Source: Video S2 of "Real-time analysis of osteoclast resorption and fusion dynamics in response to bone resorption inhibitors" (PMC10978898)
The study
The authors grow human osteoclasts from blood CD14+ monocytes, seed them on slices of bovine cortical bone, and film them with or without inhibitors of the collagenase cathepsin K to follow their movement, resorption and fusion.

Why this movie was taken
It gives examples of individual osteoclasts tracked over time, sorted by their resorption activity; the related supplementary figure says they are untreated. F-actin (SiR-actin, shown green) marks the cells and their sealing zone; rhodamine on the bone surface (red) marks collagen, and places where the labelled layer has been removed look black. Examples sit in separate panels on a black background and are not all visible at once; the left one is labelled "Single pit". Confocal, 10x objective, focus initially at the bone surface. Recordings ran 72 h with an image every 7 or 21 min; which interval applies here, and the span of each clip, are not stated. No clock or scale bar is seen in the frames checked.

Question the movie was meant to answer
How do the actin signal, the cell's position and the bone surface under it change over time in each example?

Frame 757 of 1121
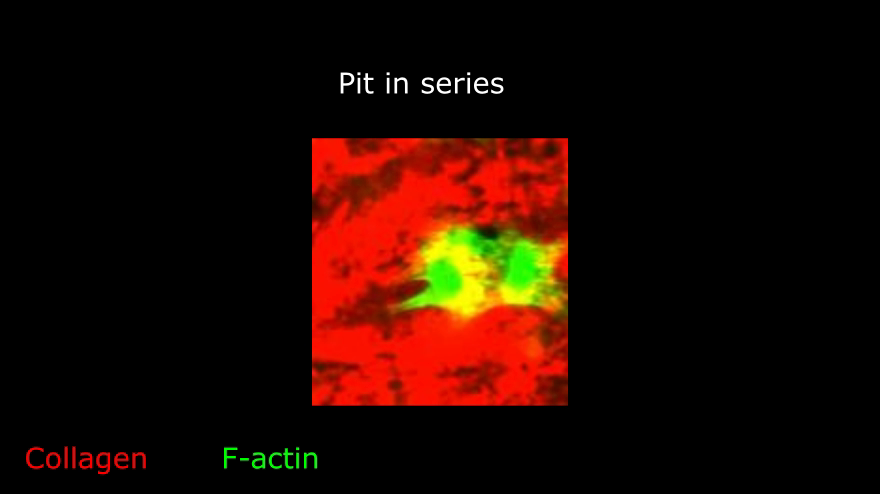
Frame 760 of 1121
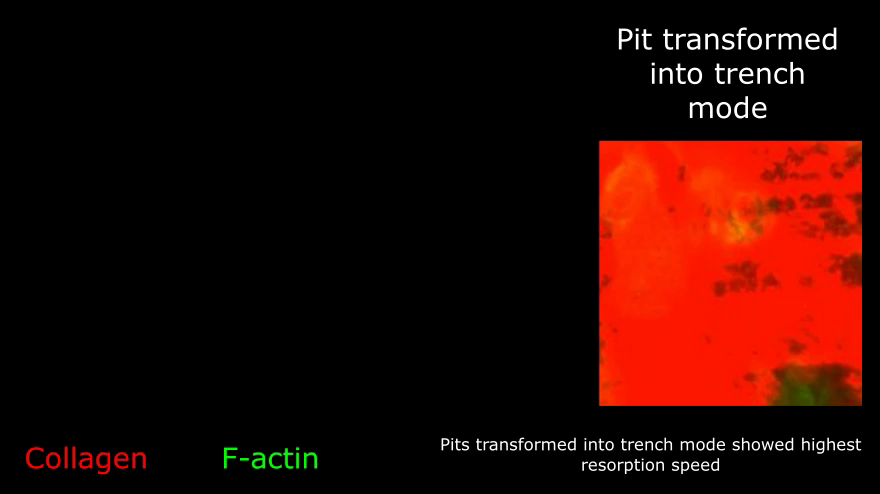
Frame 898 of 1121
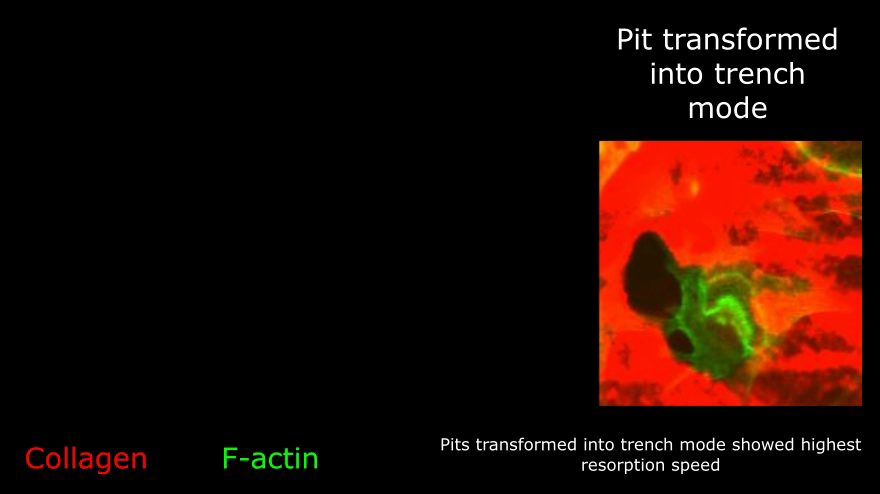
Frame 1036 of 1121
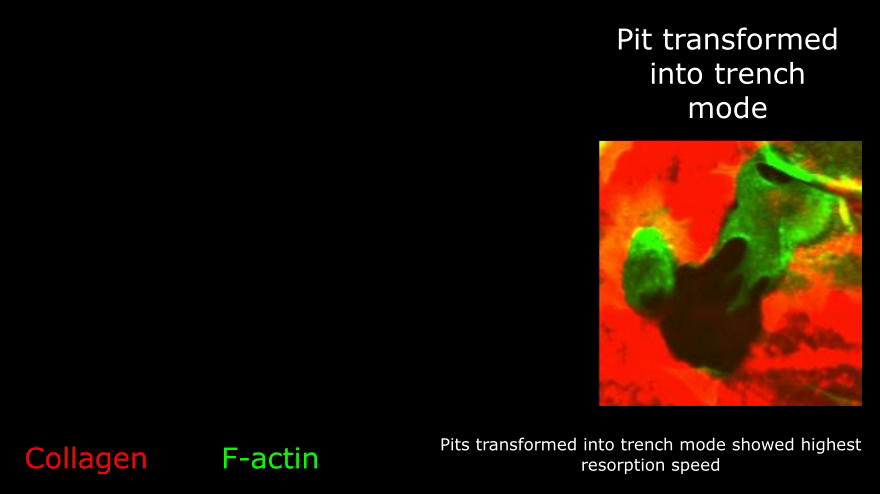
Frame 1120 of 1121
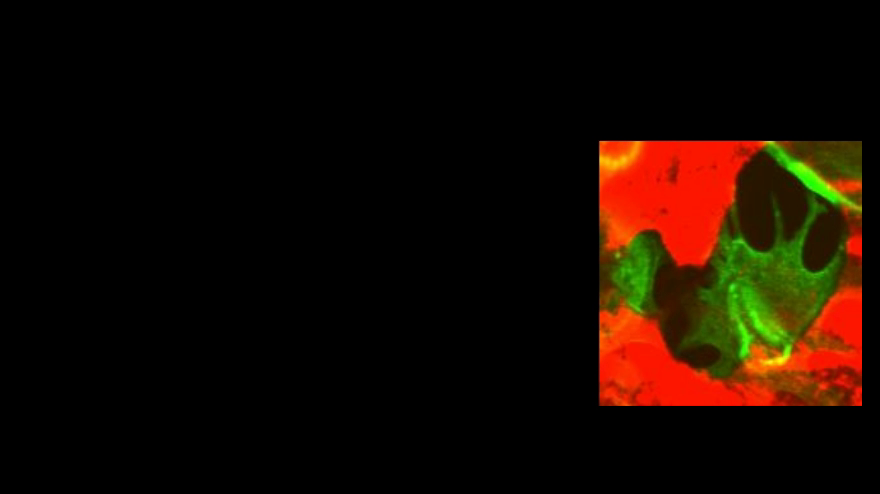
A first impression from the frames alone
A second osteoclast enters the abandoned first pit and erodes outward from its wall. An actin-rich cell seen at the corner at 965 lies beside the pit by 996 and caps its end by 1027, with no new pit visible on the intact bone between. It fills the cavity, forms a broad actin band facing away from the first cell's trench, and the low-collagen area extends through that wall (about 1050-1120). I infer that exposed cavity walls or residues left by the first cell favour a restart, and that a trench can be branched by two cells. Reuse of a site by a second cell would complicate assigning one excavation to one osteoclast. The cell's path between the sampled frames is not certain.

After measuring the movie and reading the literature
A second osteoclast reuses another cell's pit
In one filmed case, after a bone-eating cell had dug a pit and moved on, a different cell crawled into the empty pit and the bone label was then lost outward through its far wall, so two cells appear to have shaped one excavation.

Two tests that a full claim needs could not be run: the clip ends before the second cell leaves, so lasting loss of label is inferred, and the crop cuts off the left side, so an excavation arriving from outside cannot be excluded. Whether old pits attract restarts is also untested.

An osteoclast usually opens an excavation as a round pit, and some then plough sideways as a trench. In this untreated clip the first cell opens a pit and moves out to the lower right and then upward. Actin in the pit reaches its lowest level near frame 985.

A second cell, already at the upper-left margin, moves over intact bone, straddles the pit's lip at 999-1003 and fills the pit by about 1041. The first cell remains visible in its trench. No dark pit opens along the newcomer's route. It then forms a vertical actin band inside the pit.

From about 1050 the left wall loses its label. Red in a fixed box falls from 241.5 +/- 2.9 to about 112 with almost no upturn, and the first indentation, at 1055, is in the pit wall. About 1,390 pixels turn dark, roughly half the old pit's area, while control boxes on intact bone do not darken. Against this, dark patches left of the pit appeared and vanished around 921-965, the count rose again on entry before the wall changed, and 61% of the new dark area is still under actin-bearing cell. The steady, lasting fall makes resorption the better reading, at about 0.8.

So in 1 event two cells appear to have shaped one excavation. It did not clearly repeat in the 4 other movies opened. In Video 1 one cell builds an actin band on another's trench wall, another enters a trench without extending it, and Video 2 shows the same. Thus 1 of 4 noted contacts clearly led to erosion, which gives no support for a preference. Chance encounter on a crowded slice is enough, and published work treats leftover collagen as a brake on resorption.

The source passages and figures seen do not report it. Methods allow pits made by several cells, and Fig. 1A shows a second cell at a trench wall without comment; the Fig. S3 stills could not be seen. The nearest study, the founding time-lapse paper, gave no passage on such re-entry, and biopsies show osteoclasts deepening eroded surfaces. What is left as new is one live example, and a caution that excavation shape need not record one cell.

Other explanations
(a) Masking of red by cell material, about 0.1. For: reversible dark patches at 921-965 in this clip and at 219-243 in the single-pit clip; much of the new area is under cell. Against: this fall lasts more than 60 frames with almost no upturn, and the same cell crossed intact bone at 965-1009 without lasting loss.
(b) An excavation from outside the left edge merges with the pit, about 0.1, as main or partial cause. For: the spur reaches the panel edge by about 1063-1077. Against: the first indentation at 1055 is in the pit wall. Cannot be tested within this crop.
(c) A lobe of the first cell, about 0.03. Against: pit green is lowest just before entry and the newcomer crosses intact bone from the top left.
(d) Drift, focus, bleaching or repeated frames, below 0.02.
(e) For the inferred preference: chance arrival on a crowded slice (100,000 cells seeded), at least as likely as attraction.

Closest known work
Nearest: PMC5482982 (opened by keyword), the founding time-lapse study of this assay. Same: live pits, pit clusters and trenches by human osteoclasts on rhodamine-labelled bone. Differs: no passage found on a second cell re-entering a vacated pit.
PMC12771366 (opened by keyword): osteoclasts among reversal cells deepen eroded surfaces in human cortical bone. Same: resorption resumed on already eroded bone. Differs: biopsy histology, cells not followed.
PMC3827903 (opened by keyword): actin ring attached to the cavity wall in trail formation. Same: lateral erosion from a wall. Differs: the cell's own trail.
PMC7460581 (opened by keyword): collagen as a negative regulator of resorption, leftover collagen making cells stop. Speaks against residues as attractant.
PMC8042231 (opened by keyword): nothing on second-cell restart found. PMC12266958 (opened; no keyword match). PMC6542781 (abstract only): osteopontin in lacunae, untested here.
Left as new: one live example of an identified second cell extending another cell's vacated pit.

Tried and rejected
Drift, splicing, bleaching and focus as causes. Fusion of the two cells (no merging of bodies by 1121). Upper pit of the single-pit clip as a negative control: its area is about 1,220-1,320 px in many frames, with transient readings up to about 1,760, and little actin re-enters it, so it tests little. Preference for old pits: too few contacts, no denominator of area or dwell time. Hours: not given, because the frame interval of this clip is not stated.

